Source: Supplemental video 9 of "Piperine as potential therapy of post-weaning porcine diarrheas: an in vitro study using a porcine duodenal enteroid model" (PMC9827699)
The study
The authors grow enteroids from duodenal crypts of weaned piglets and use them to test how piperine, a black pepper alkaloid, affects processes linked to post-weaning diarrhea. One test is a swelling assay, in which the area of 3D enteroids is measured as a readout of fluid secretion.

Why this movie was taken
It is one condition of the swelling assay with the E. coli heat-stable toxin STa. Enteroids in Matrigel were pretreated for 1 h with 50 µM GlyH-101, an inhibitor of the CFTR chloride channel, and then given 100 nM STa. Companion movies show vehicle, STa alone, and STa with CFTRinh-172, piperine or DIDS. Single grayscale transmitted-light field, no fluorescent marker; many enteroids at different focal depths. Images every 5 min; printed clock (h:mm:ss) runs 0:00:00 to 3:00:00. It is not stated whether clock zero is the moment of toxin addition. Scale bar 1000 µm. The treatment is not printed in the frames.

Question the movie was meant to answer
Does the size of the enteroids change over 3 h with STa in the presence of GlyH-101, and if so, how?

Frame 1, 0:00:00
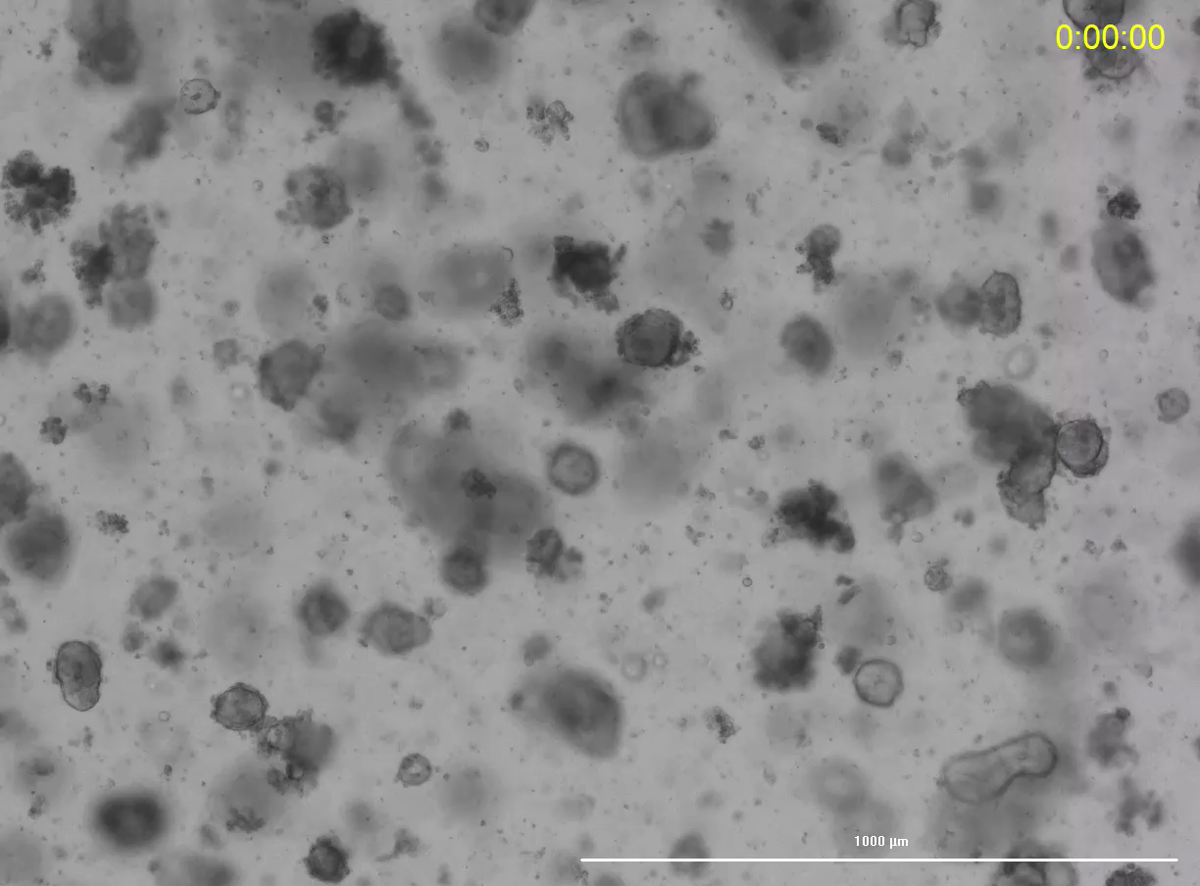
Each enteroid is a closed sac of piglet duodenal epithelium grown from crypt stem cells, and in Matrigel its apical surface normally faces the lumen. In intestinal epithelium generally, NKCC1 loads chloride across the basolateral membrane and CFTR releases it apically; sodium and water follow. Because the sac is sealed, secreted fluid stays inside and stretches the wall, so area reports net secretion.

STa binds apical guanylyl cyclase C and raises cGMP, which activates CFTR through PKGII and restrains sodium absorption by NHE3. GlyH-101 blocks the CFTR pore from its outer, here luminal, side, so both toxin and blocker probably have to reach the enclosed lumen to act. Swelling that persists would suggest incomplete block or another route for anion secretion; no swelling would fit CFTR dependence, provided STa alone swells its companion culture.

At clock zero the population is mixed. Some enteroids are thin-walled cysts with a clear lumen, roughly 80–90 µm across, and one is an elongated, two-lobed sac; these already hold fluid. Others are denser, with thick walls or little visible lumen, and the dark, ragged clumps are probably dead or shed cells. Blurred enteroids lie at other depths. One frame cannot show whether secretion has begun.

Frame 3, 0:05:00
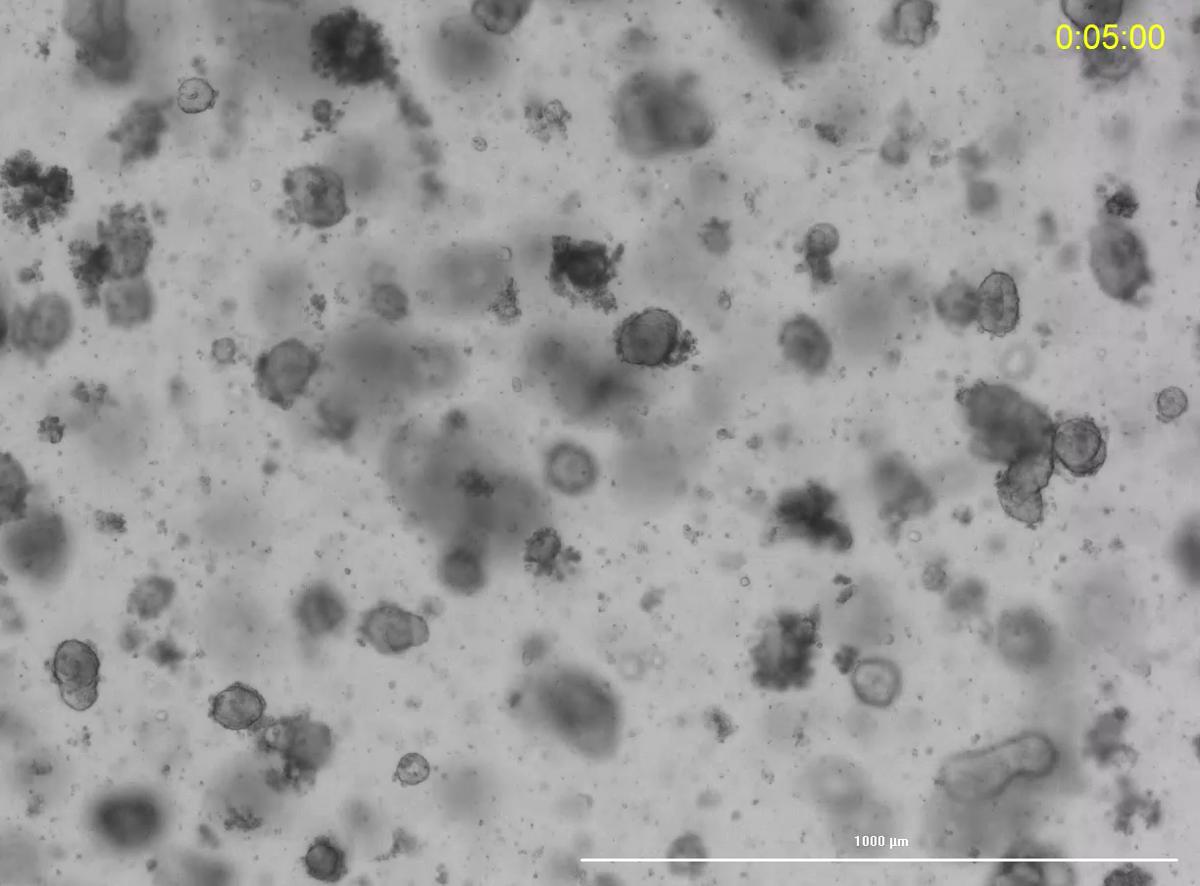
The epithelium shows no clear net secretion over these five minutes. The thin-walled cysts keep their diameters of about 80-90 µm, and the elongated two-lobed sac keeps its length and shape, so the fluid held inside them has not changed measurably. Several enteroids look smoother and more sharply outlined, including the small one with a bud beside its round body, but the focal plane has shifted slightly, so this cannot be read as filling or as a new bud.

This early stillness would fit chloride exit being held back by the GlyH-101 given beforehand. It would equally fit a delay while STa crosses the Matrigel, reaches guanylyl cyclase C on the enclosed apical surface and raises cGMP, especially if the toxin was added close to clock zero. Fluid must also accumulate before the wall visibly stretches: a diameter gain of a few percent would be lost in the focus change. The interval therefore serves as a baseline, not as evidence of block.

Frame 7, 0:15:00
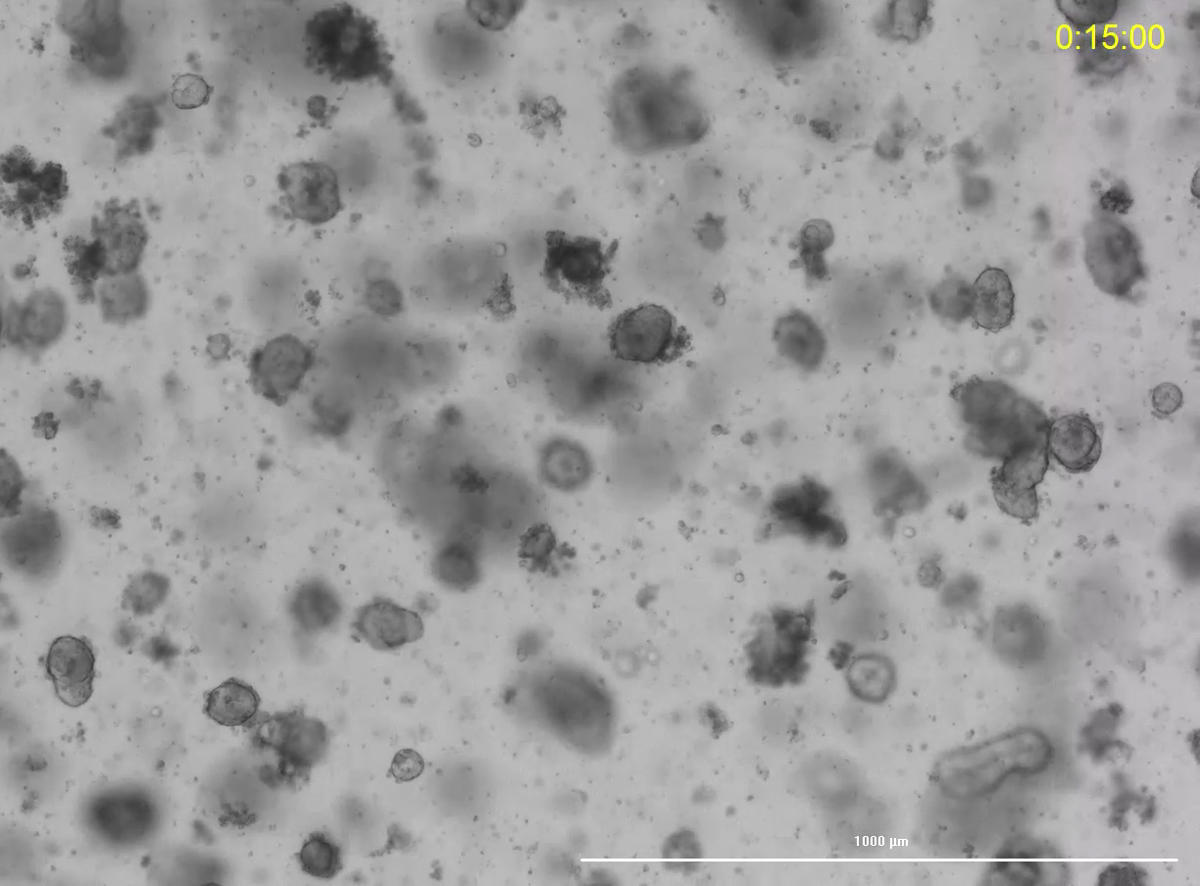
The epithelium still shows no net fluid gain. The thin-walled cysts remain about 80-90 µm across, and the two-lobed sac keeps its length of roughly 200 µm and its narrower waist, where added luminal pressure might be expected to round it. Its wall and those of some cysts look crisper or thicker, but a further small focus change explains this better than cell swelling or wall remodelling. All the enteroids shift together with the surrounding debris, so none is migrating or being pushed by an expanding neighbour.

Fluid leaving the cells for the lumen is therefore either small or balanced by absorption. Fifteen minutes of stillness is compatible with GlyH-101 holding CFTR shut, but slow STa delivery remains possible. The limit is sensitivity: a 3% rise in diameter, about 9% in volume, would span only a pixel or so, and slow secretion could hide beneath it.

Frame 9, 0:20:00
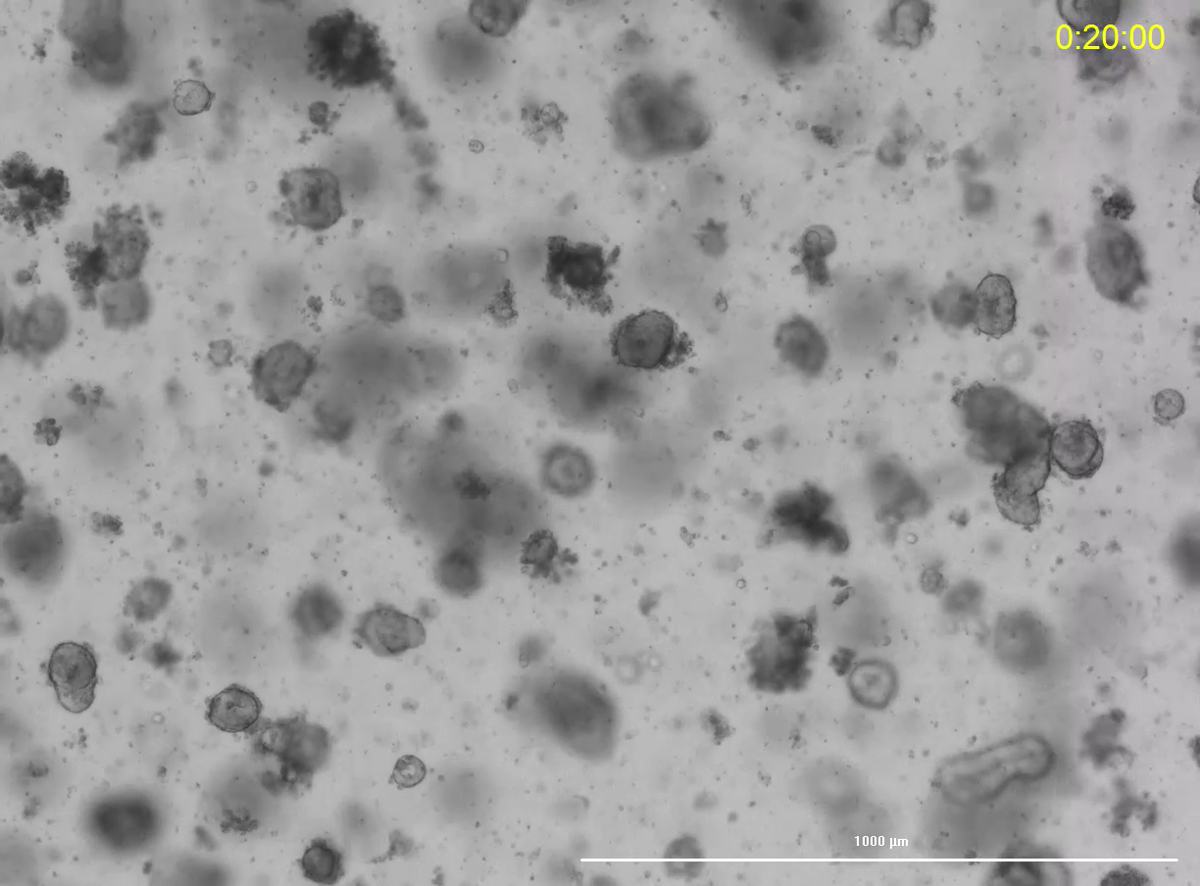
The epithelium again shows no measurable net secretion. The thin-walled cysts and the waisted, two-lobed sac keep their size and shape, and the whole field has only shifted together by about 10 µm. The rounded enteroid with a cluster of probably shed cells against its flank gives a useful local check: its wall has not visibly pushed into that cluster or drawn away from it, so its lumen has neither filled nor emptied detectably.

The lack of shrinkage matters too. The sacs still hold the fluid they had at clock zero, so there has been no gross rupture. Constant size does not establish a tight barrier, however, because a slightly leaky sac could keep its shape in Matrigel. GlyH-101 holding back CFTR would fit, but slow STa delivery or weak toxin responsiveness would look the same this early.

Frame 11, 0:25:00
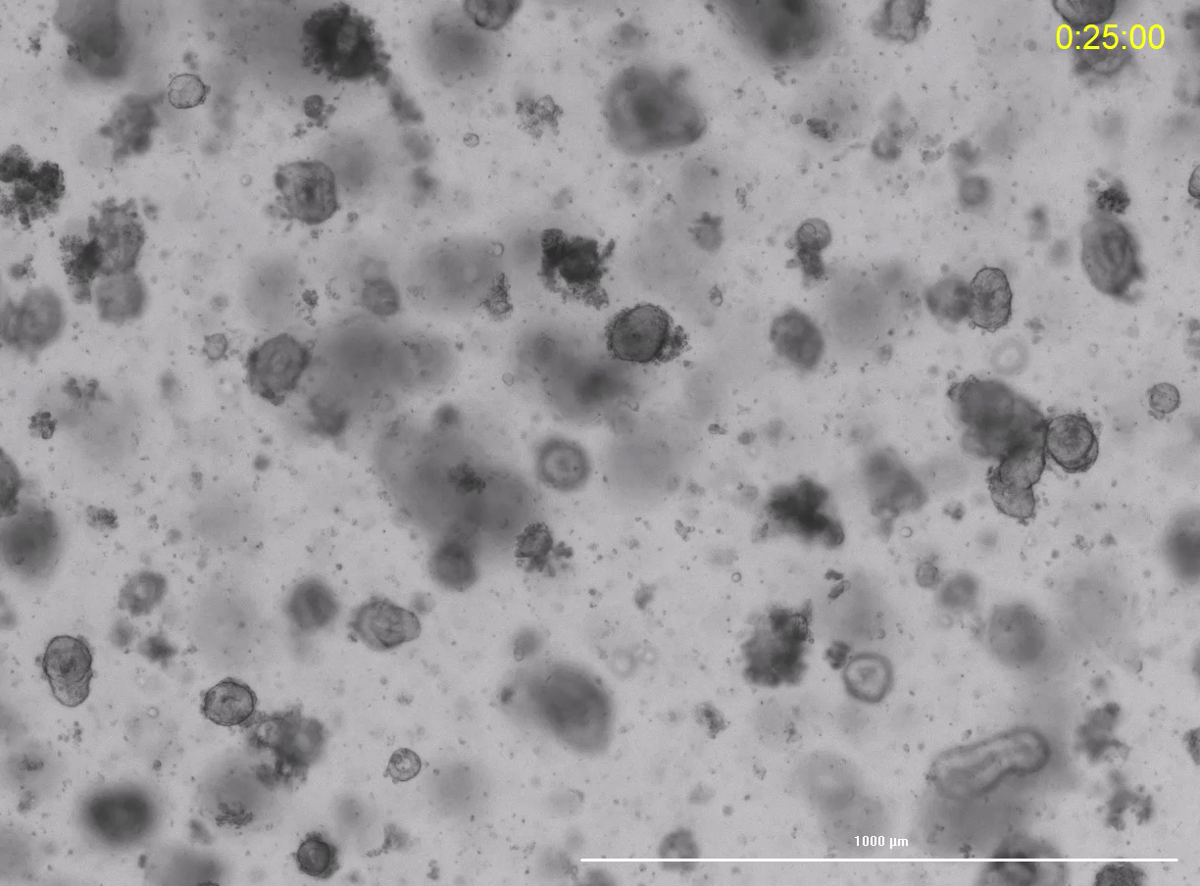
The epithelium shows no strong net secretion at 25 minutes, though the population is not perfectly still. The thin-walled cysts keep their diameters and the two-lobed sac keeps its waist. One sharp ovoid enteroid, with a dense body and a paler tapering end, is about 2% wider than at 0:05. Where enteroids touch, as in the cluster with a round cyst against its side, the contacts keep the same geometry, so no sac is swelling into its neighbour. The whole field has moved together by about 13 µm. Fine debris has sharpened along with the walls, so their crisper look is optical.

A 2% gain is at the edge of what can be measured, and it appears in an enteroid with little open lumen rather than in the clear cysts. It could be slow filling or simply growth. Chloride exit held down by GlyH-101 would fit the quiet majority, with slow STa action not excluded.

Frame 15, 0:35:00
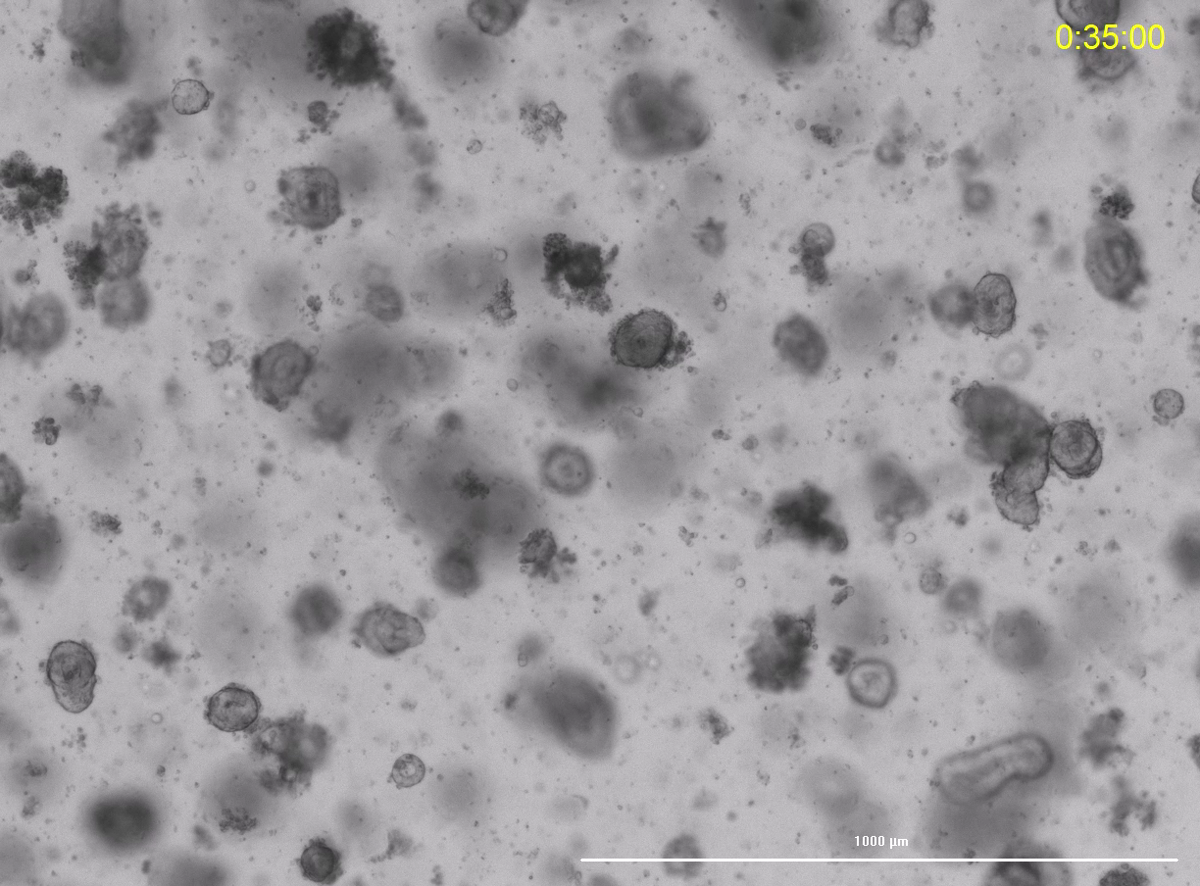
Most of the epithelium shows no measurable net secretion at 35 minutes. The thin-walled cysts keep their diameters to within a pixel or so (about 2 µm), the two-lobed sac keeps its length and waist, and the cyst lying against the large cluster keeps the same contact. The ovoid enteroid with the paler end has widened by about 3% since 0:05, a small gain its neighbours do not share equally. In one dark clump, a rounded granular knob now stands out from the core, so probably dying or loosely attached cells are rearranging there.

In other intestinal organoids, forskolin, which raises cAMP inside the cell, often causes visible swelling within about half an hour. STa is a slower stimulus here: the companion culture given STa alone has enlarged by only about 5% in area at this time. Near-stillness at 35 minutes therefore says little about GlyH-101 block. Toxin access remains possible as a limit too, with tight junctions probably the slower barrier than Matrigel.

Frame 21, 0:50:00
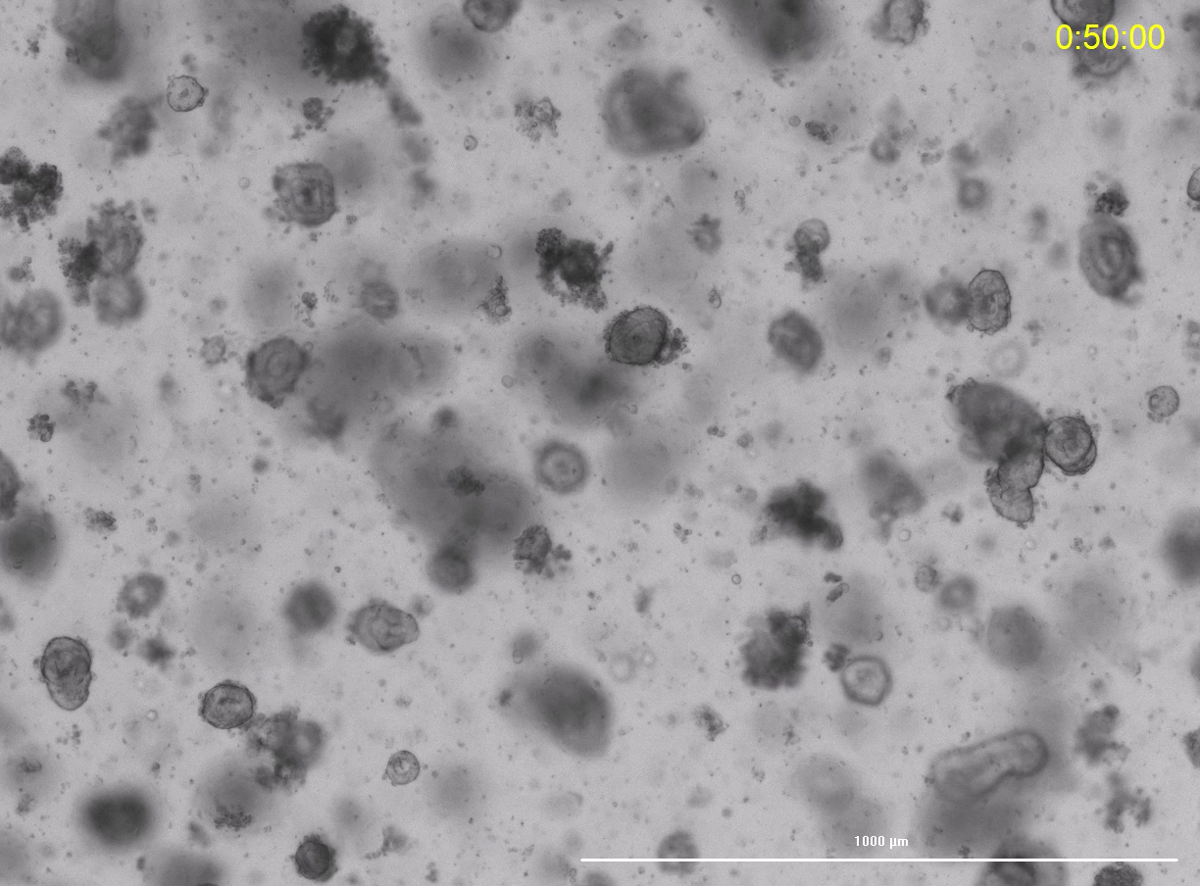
The epithelium is mostly steady in size at 50 minutes, but slow changes are building. The clear thin-walled cysts keep their diameters to within about a pixel or two, and the cyst pressed against the large cluster has not moved relative to it. The ovoid enteroid with the paler end is now about 5% wider than at 0:05, roughly a tenth more area, so one enteroid at least has slowly gained volume. Luminal fluid is near balance in most sacs, not in all.

The two-lobed sac and several deeper enteroids have begun to let less light through, while fine debris stays sharp; their cells or contents are probably becoming more light-scattering. The granular knob on the dark clump has also grown. These are possible signs of stress, without gross collapse.

In other cells, GlyH-101 also inhibits calcium-activated and volume-sensitive chloride channels [PMC9849171], so restrained swelling would not single out CFTR.

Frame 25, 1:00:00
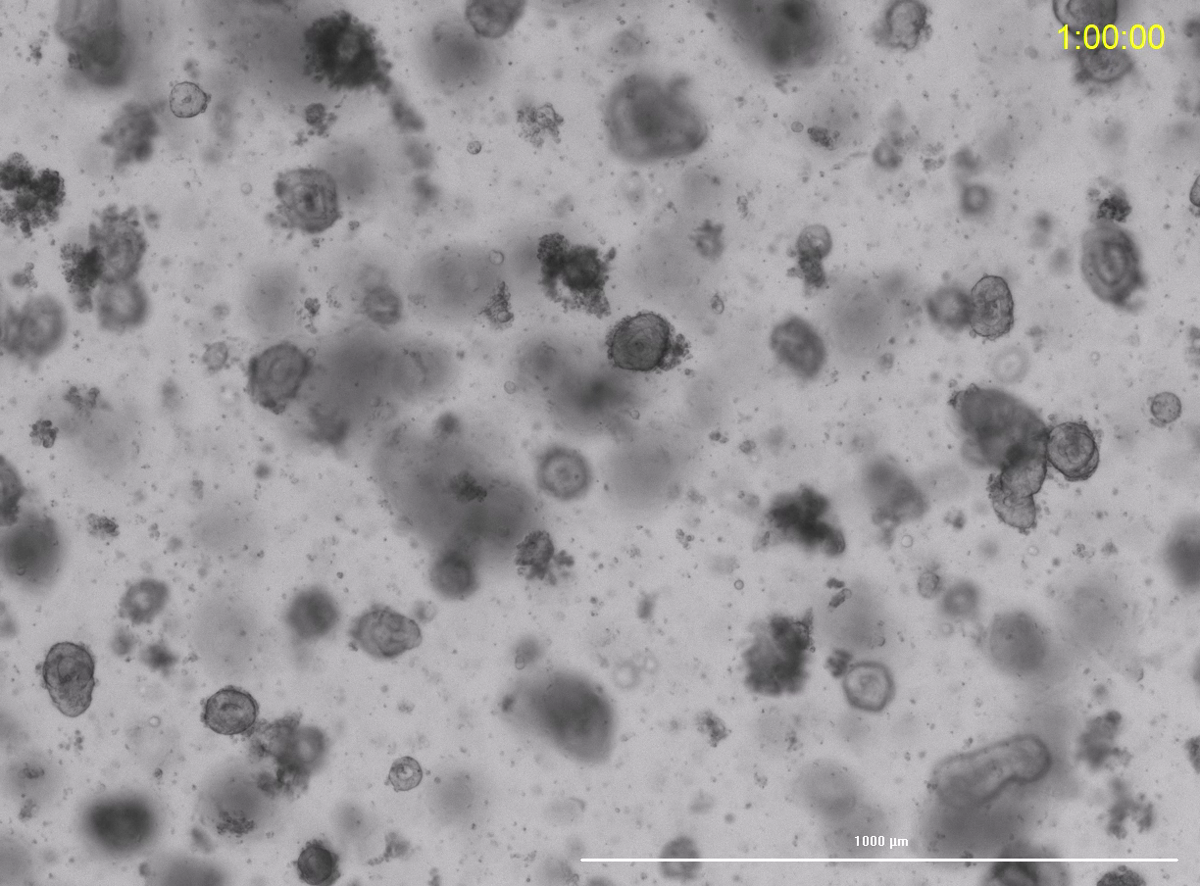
The epithelium still shows no strong net secretion at one hour, though some sacs are slightly larger. The clear thin-walled cysts stay within about a pixel (2 µm) of their size ten minutes earlier, the two-lobed sac keeps its waist, and the rounded enteroid neither pushes into nor pulls away from the shed cells on its flank. The ovoid enteroid continues its slow gain. A further change is in opacity: the ovoid enteroid, the two-lobed sac and several deeper enteroids look darker through their centres than at 0:50. Enteroids and debris move together by roughly 10 µm, and debris stays sharp, so defocus does not explain it.

The size record suggests that fluid flux is small, or that secretion and absorption nearly cancel. If STa has reached guanylyl cyclase C, cGMP should also be restraining NHE3, so low flux both ways with GlyH-101 limiting chloride exit is possible. A culture barely reached by toxin could look similar in size, but would not by itself explain the darkening.

